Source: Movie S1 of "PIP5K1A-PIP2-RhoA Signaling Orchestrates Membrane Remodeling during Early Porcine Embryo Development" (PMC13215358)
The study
The authors use parthenogenetically activated pig embryos, injected with RNAs, to test what the PIP2-making kinase PIP5K1A does in membrane dynamics and early cleavage.

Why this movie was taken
It is part of the basic description, before PIP5K1A is perturbed. Green is PH-PLCD1-eGFP (PIP2 probe); red, shown orange, is UtrCH-mCherry (F-actin probe); the third column is the overlay. A: MII oocyte, embryo with cytochalasin B (CB, F-actin inhibitor) and embryo without CB, imaging begun 3 h after injection. B-F: slice 1 and slice 2, probably the centre and top layers of flattened samples. Ba: 3 h after 100 ng/µL UtrCH-mCherry RNA; Bb, Bc: 3 h and 12 h after 500 ng/µL. C: probably high UtrCH-mCherry around division. D (a, b): cytokinesis at lower probe expression. E: fragmented embryo. F: apparently a comparison for D; exact condition unsure. Each panel has its own min:s clock, starting at 00:00 and ending between about 4 and 11.5 min; C is blank in the last frame. Scale bar 25 µm.

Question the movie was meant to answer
Where are the PIP2 and F-actin signals, and how, if at all, do they change over minutes across these samples, probe doses and division states?

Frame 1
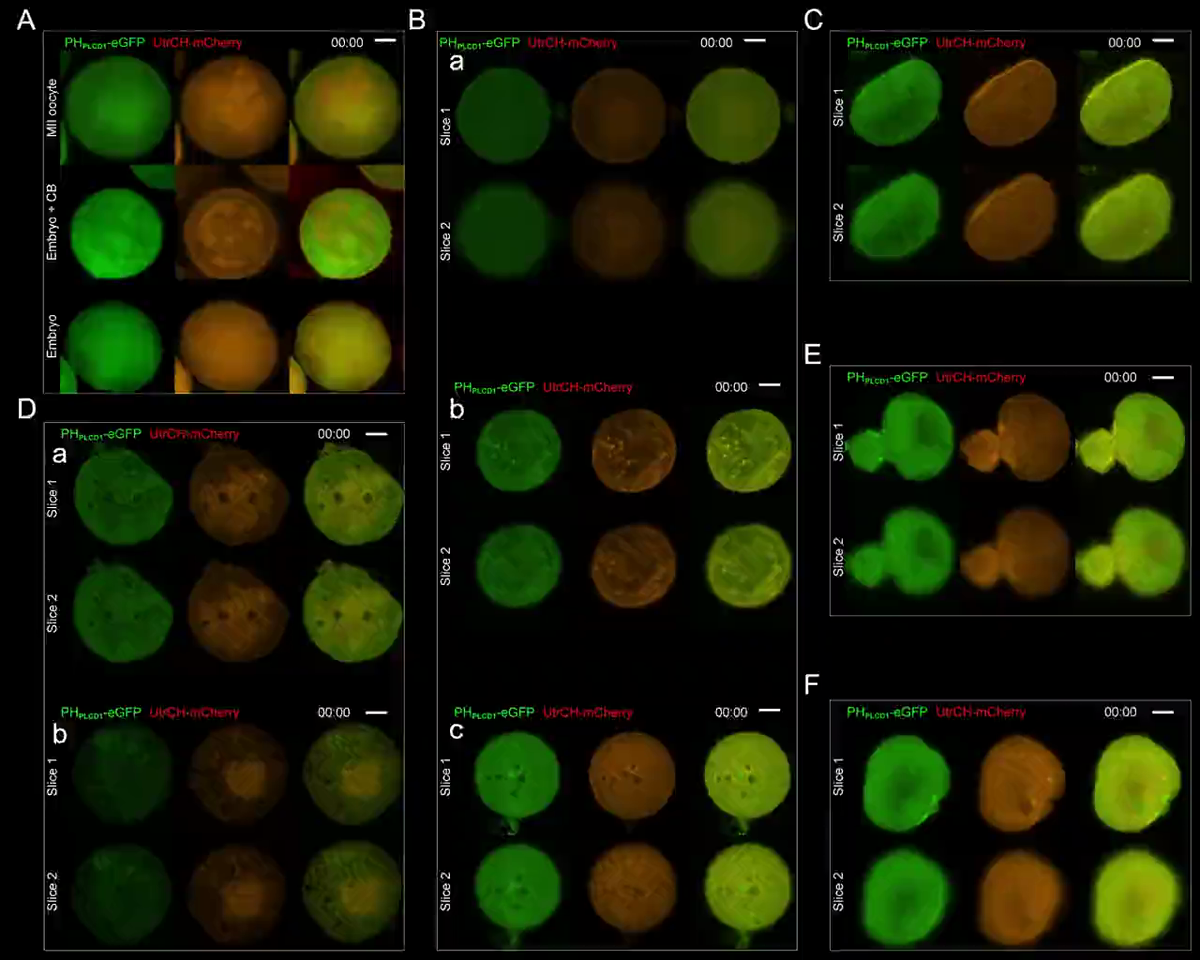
The pig egg and early embryo are large, lipid-rich cells enclosed by a plasma membrane coupled to a cortical actin mesh. In other cells, PIP2, made by kinases such as PIP5K1A, recruits actin regulators and membrane-cortex linkers, and helps anchor the contractile ring during cytokinesis. PH-PLCD1-eGFP reports PIP2 and UtrCH-mCherry reports F-actin, but unbound probe also fills the cytoplasm. The experiment asks where the two coincide, whether they move over minutes, and how actin inhibition, probe dose and division alter this.

At the start, the MII oocyte and untreated embryo are round with mostly diffuse signal, so little membrane enrichment is resolved. With CB, UtrCH is patchy inside the embryo, perhaps F-actin reorganised into aggregates. The low-dose embryo is nearly uniform, whereas at 500 ng/µL the 3 h embryo carries bright foci and curved strands in both channels; the 12 h embryo is smoother, with small dark inclusions. The elongated embryo in C has both probes concentrated along one edge. In E, both mark the junction between a large cell body and a smaller fragment, and in F, foci sit beside an indentation, suggesting PIP2 and actin gather where the surface folds, although overlapping membrane could also brighten these sites. No ingressing furrow can be established from one time point.

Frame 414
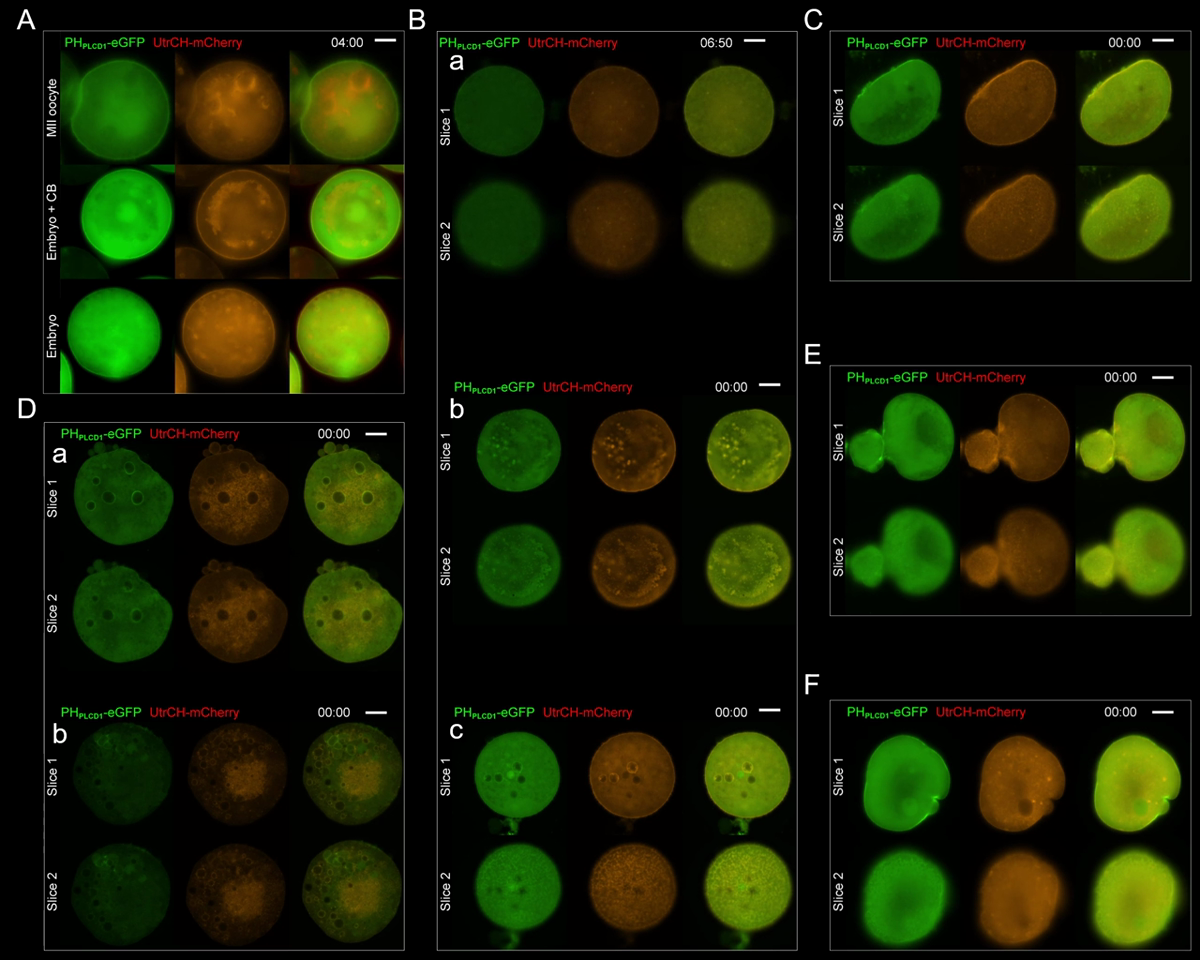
The samples in A keep their broad PIP2 and actin layout over 4 min, but not unchanged. The MII oocyte is pressed inward where a neighbouring cell touches it: a dent forms from about 01:30, and PH-PLCD1 brightens along the contact, through apposed membranes or local PIP2. Elsewhere it keeps a thin PH-PLCD1 rim around patchy internal UtrCH. The CB-treated embryo retains a UtrCH rim and a crescent of inner aggregates, so the drug has not removed all probe-bound F-actin. In other cells, cytochalasins block barbed-end growth and gather surviving filaments into clumps, which probably explains the crescent. A round, UtrCH-poor body brightens in PH-PLCD1 near its centre by 04:00, perhaps a nucleus coming into focus. The untreated embryo gains a UtrCH rim and scattered foci, through local assembly or a focus change.

The low-dose embryo in Ba shows a UtrCH rim, sparse fine puncta, no clear PH-PLCD1 rim and no large aggregates by 06:50; the foci in Bb may therefore depend on probe dose. Its UtrCH signal rises by almost 30% while PH-PLCD1 stays flat, so overall brightness may reflect more probe rather than more F-actin. The other clocks remain at 00:00, so their sharper detail is not biological change.

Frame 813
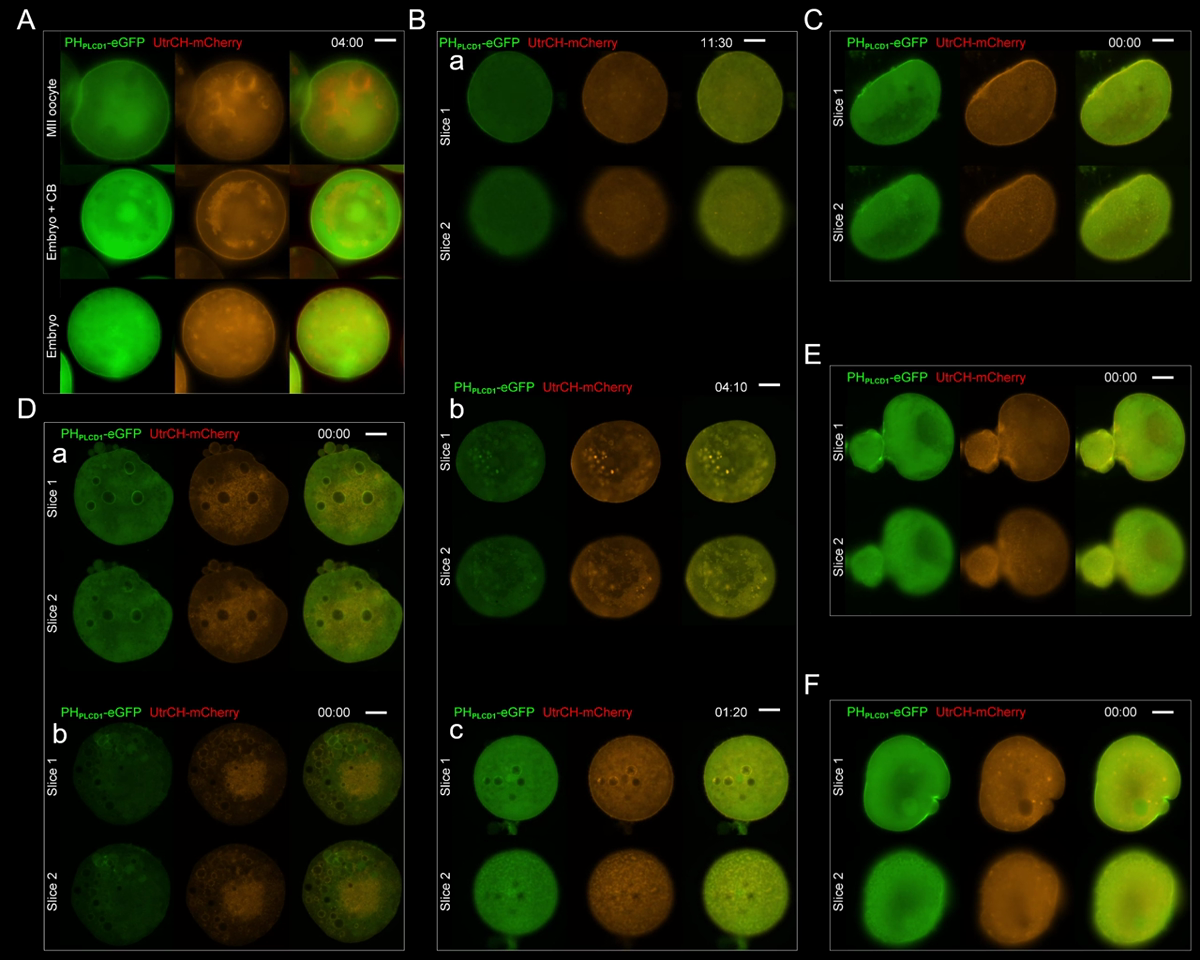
The high-dose 3 h embryo in Bb deforms over about 4 min while keeping its clustered foci. Its outline broadens slightly and becomes a little angular, and its UtrCH foci persist but shift, with some small ring-shaped bodies among them; the short streaks in the upper layer give way to more discrete spots. Cortical actomyosin tension could drive the change of shape, although settling or flattening of the sample could do the same. Both probes still mark many of the same foci, and the rings suggest that some are membrane vesicles coated with actin. PH-PLCD1 falls by about a third in both layers while average UtrCH stays level, which fits bleaching or PIP2 loss better than a focus shift.

The low-dose embryo in Ba reaches 11:30 still without large aggregates. It has shrunk slightly in outline, and a faint PH-PLCD1 rim is now discernible that was not clear at 06:50. In Bc, the 12 h embryo stays round and its dark inclusions, several ringed by UtrCH, move only slightly in 80 s. A small PH-PLCD1-bright, UtrCH-poor body among them may be a nucleus. Its lack of large foci at the same 500 ng/µL suggests that RNA dose alone does not determine aggregation; time after injection or embryo condition may matter too.

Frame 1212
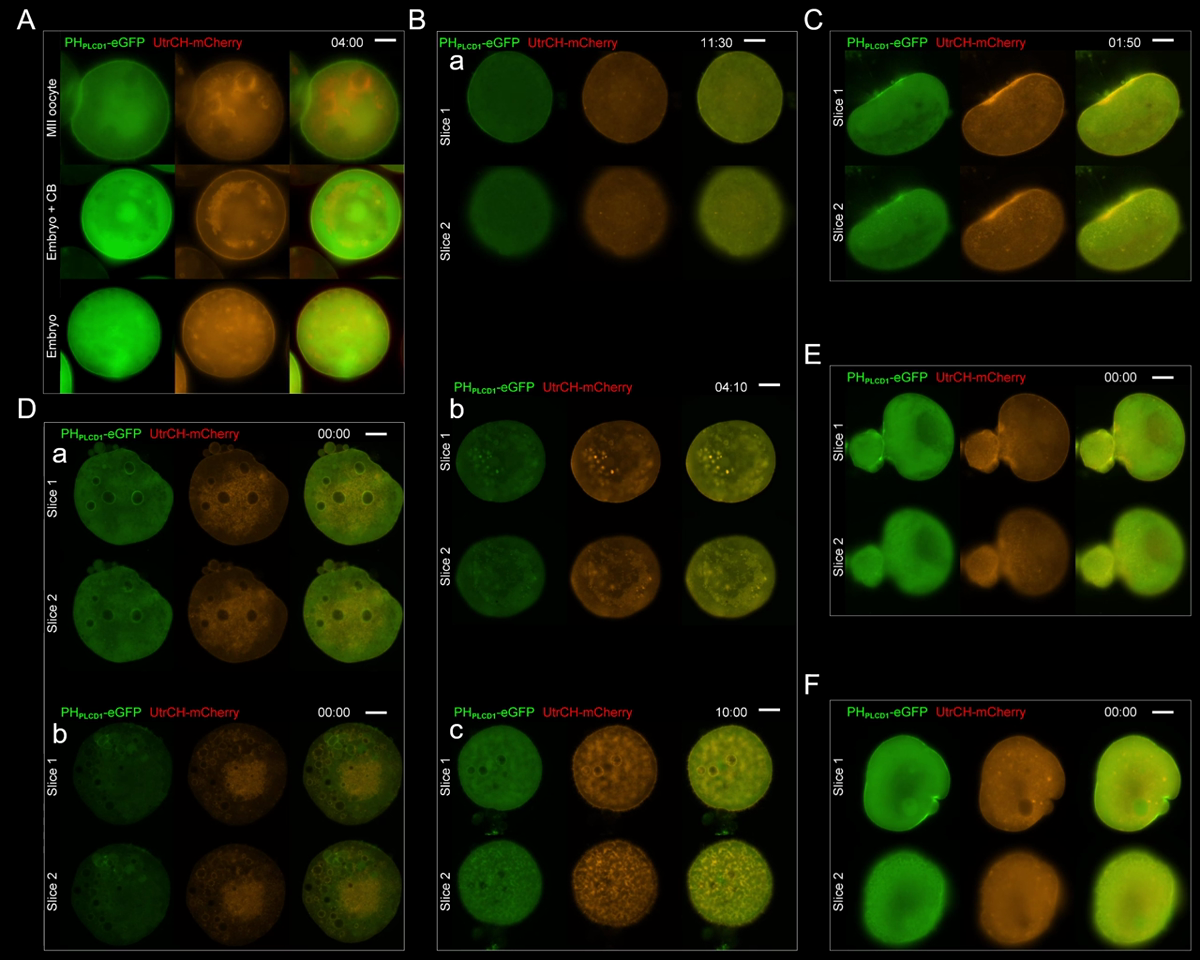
The 12 h embryo in Bc reorganises its F-actin over about 9 min. In the upper layer UtrCH starts finely grained and is already coarsening by 02:40, becoming a field of short curved strands by 10:00; the central layer follows from about 04:30 to 05:20 with broader patches. PH-PLCD1 gains a weaker mottling in the upper layer. The gradual, staggered change argues against a single focus jump. Actomyosin could be pulling filaments into clusters, and in Drosophila oogenesis high utrophin-probe expression caused abnormal F-actin dynamics [PMC5690639]; light stress is another possibility. PH-PLCD1 dims by about a quarter, which could be bleaching. The 12 h embryo therefore does not resist aggregation but develops it during imaging.

In C, the embryo begins to bend inward on one side within 1 min 50 s. The edge already rich in both probes flattens and becomes slightly concave, UtrCH intensifies there, and PH-PLCD1 stays enriched along it. This fits an early one-sided cleavage furrow, with PIP2 and actin accumulating where the cortex contracts, although local cortical contraction without division remains possible.

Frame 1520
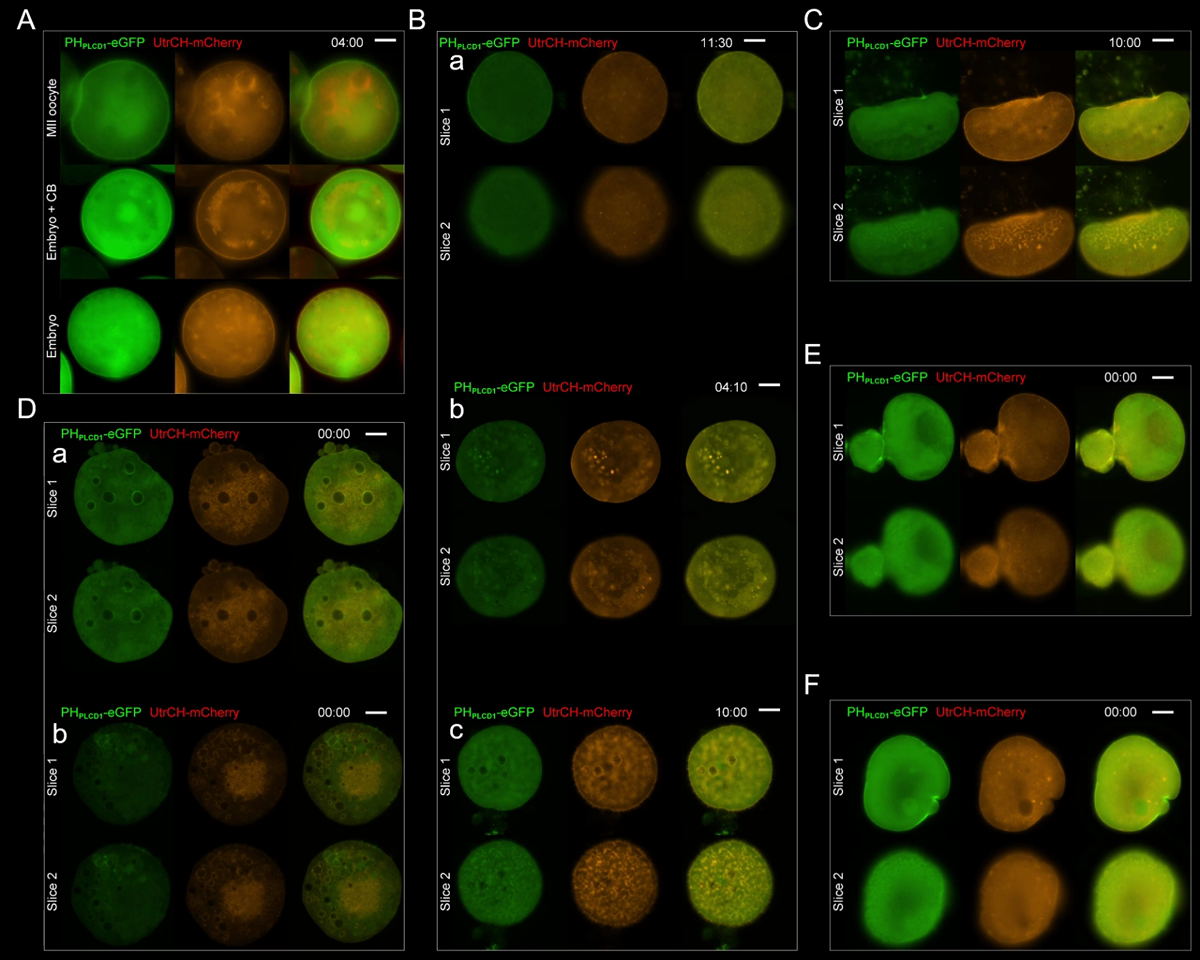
The embryo in C bends inward and then largely flattens without dividing. Its concavity deepens to a bean shape about 9 µm deep by 04:30, holds until about 06:00, then becomes shallower until a broad, slightly concave edge remains at 10:00. The edge band of UtrCH and PH-PLCD1 is strongest near 02:30 and is already fading while the bend is still deepening, as if a local contractile cortex formed early and dispersed, though bleaching and the embryo's shift in position could contribute. Fine PH-PLCD1-bearing strands stretch outward from the concave edge from about 03:10, with particles beyond, perhaps membrane tethers left as the surface is pulled in. My early-furrow reading is weaker: this is either a furrow that regressed or a transient one-sided contraction.

UtrCH foci meanwhile build up in the upper layer, first on either side of the bend, then filling the cytoplasm beneath it by 10:00, while PH-PLCD1 shows only faint counterparts. As in Bc, F-actin clusters during imaging, and UtrCH overload may have disturbed the filament turnover that a furrow needs. Alternatively, filaments leaving the edge band may feed these clusters.

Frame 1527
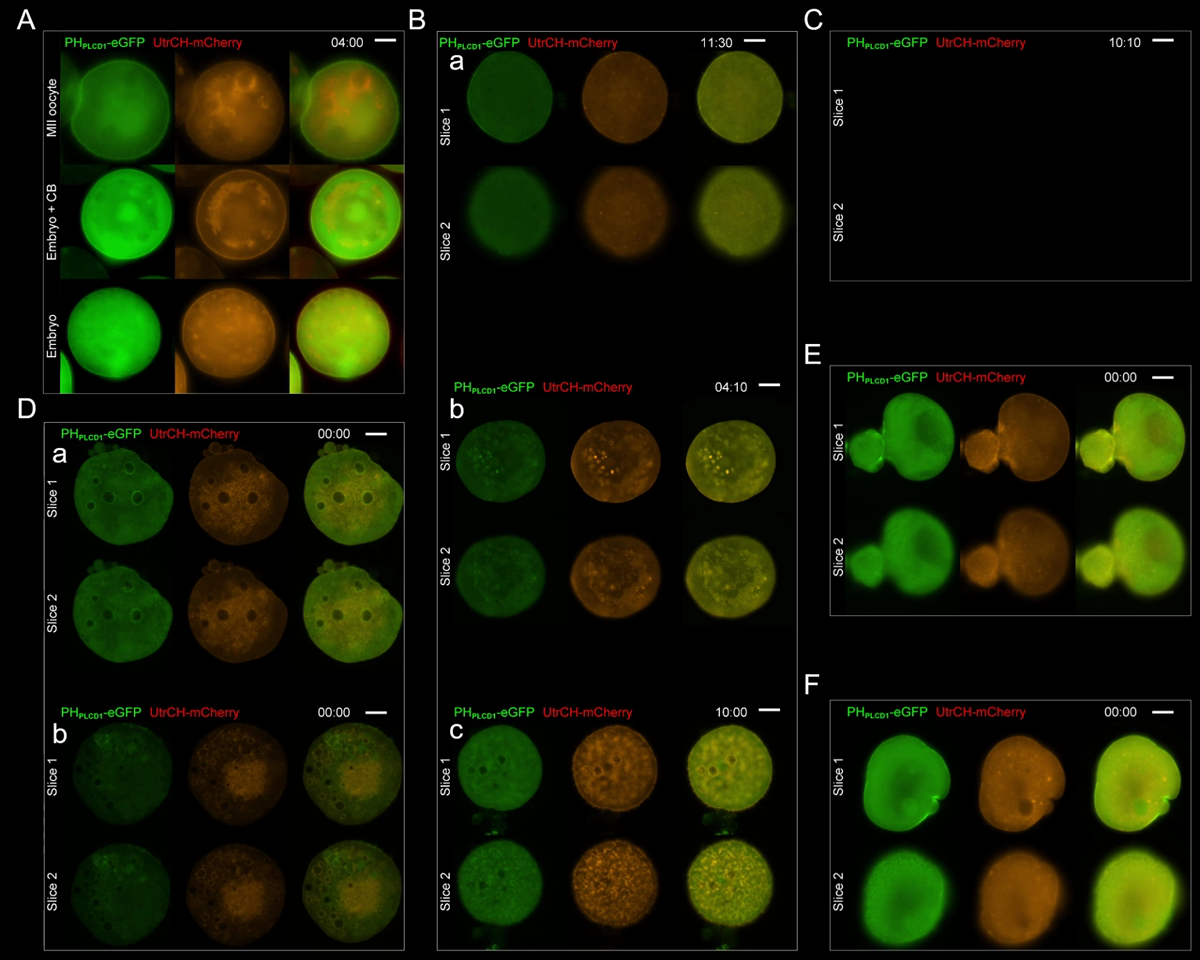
No sample visibly changes over this interval. The embryo in C has not lysed or lost its probes: both channels, both layers and the particles outside the cell all go blank together within 10 s, which marks the end of that recording rather than a biological event. Its last observed state is therefore the one at 10:00, still undivided, with a broad shallow concavity and dense UtrCH foci in the upper layer. Whether it later furrowed again, stayed arrested or fragmented is unknown, so a regressed furrow and a transient one-sided contraction both remain possible.

The embryos in D, E and F are still at 00:00 and say nothing yet about dynamics. D will be the useful comparison: if its embryos, with less UtrCH, complete cytokinesis, that would support my guess that probe overload hindered C, though differences between embryos could also explain it.

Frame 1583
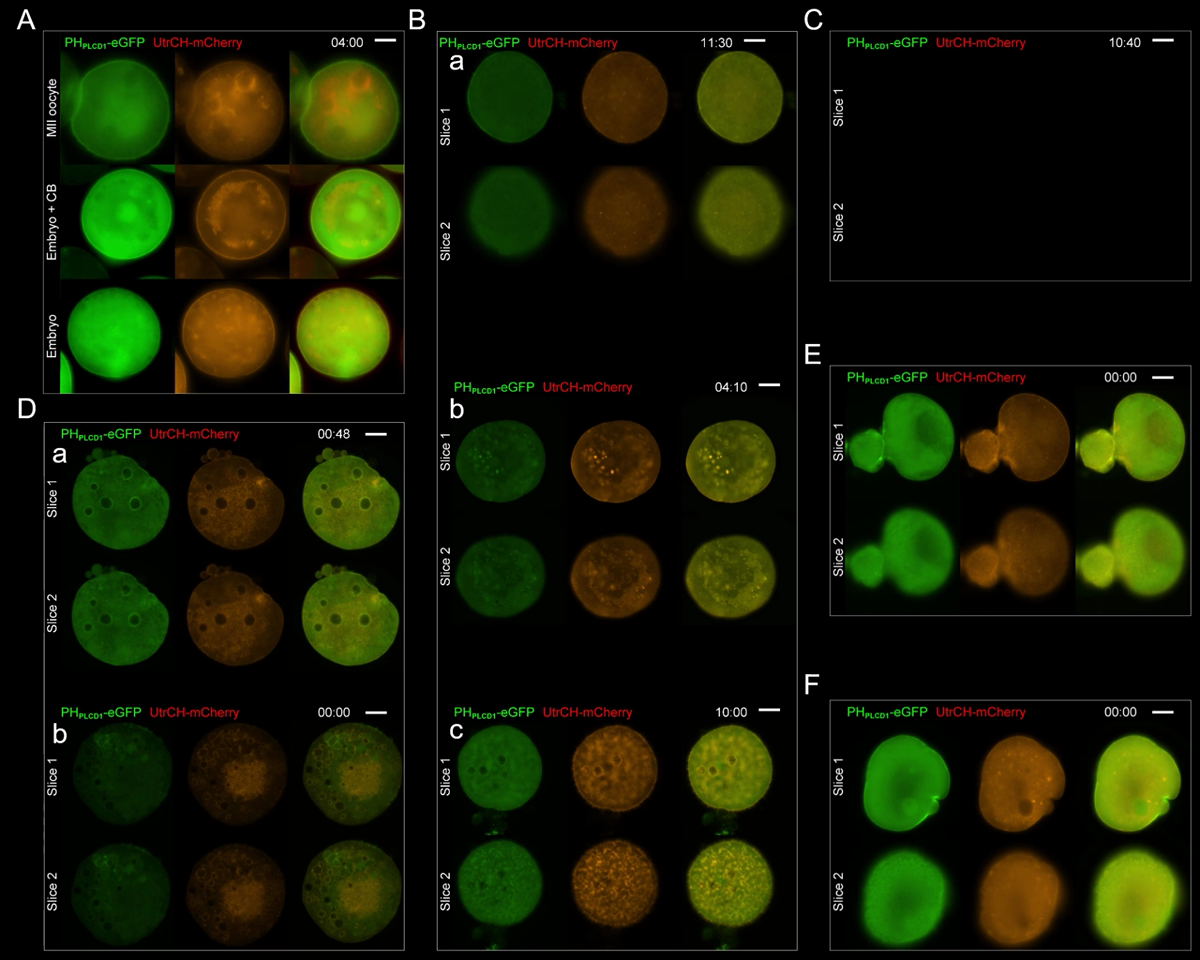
The embryo in D(a) gathers F-actin beside the slightly indented, flattened stretch of its cortex, within tens of seconds. A faint UtrCH spot is already there at 00:00 and strengthens through 00:48 in both layers, while the surface beside it looks a little more notched. PH-PLCD1 shows no equally clear focus, so PIP2 enrichment is not resolved here. This fits local actin assembly or inward flow at the start of a one-sided furrow, but a fold drifting into focus could also concentrate the signal. Ingression is too slight to call cytokinesis.

The deeper cytoplasm is filled by a granular UtrCH-rich zone whose border runs toward this spot, and its contrast with the UtrCH-poor cytoplasm begins to fall. In mouse zygotes a cytoplasmic F-actin mesh and a cage around the spindle are known [PMC4725770]; this zone may be similar. The round inclusions stay dark inside, and PH-PLCD1 outlines some of them. These are probably vacuoles bounded by PIP2-bearing membrane. The cluster of blebs at the surface persists, which may reflect weak membrane-cortex attachment or earlier fragmentation, so this embryo is not an undisturbed control for C.

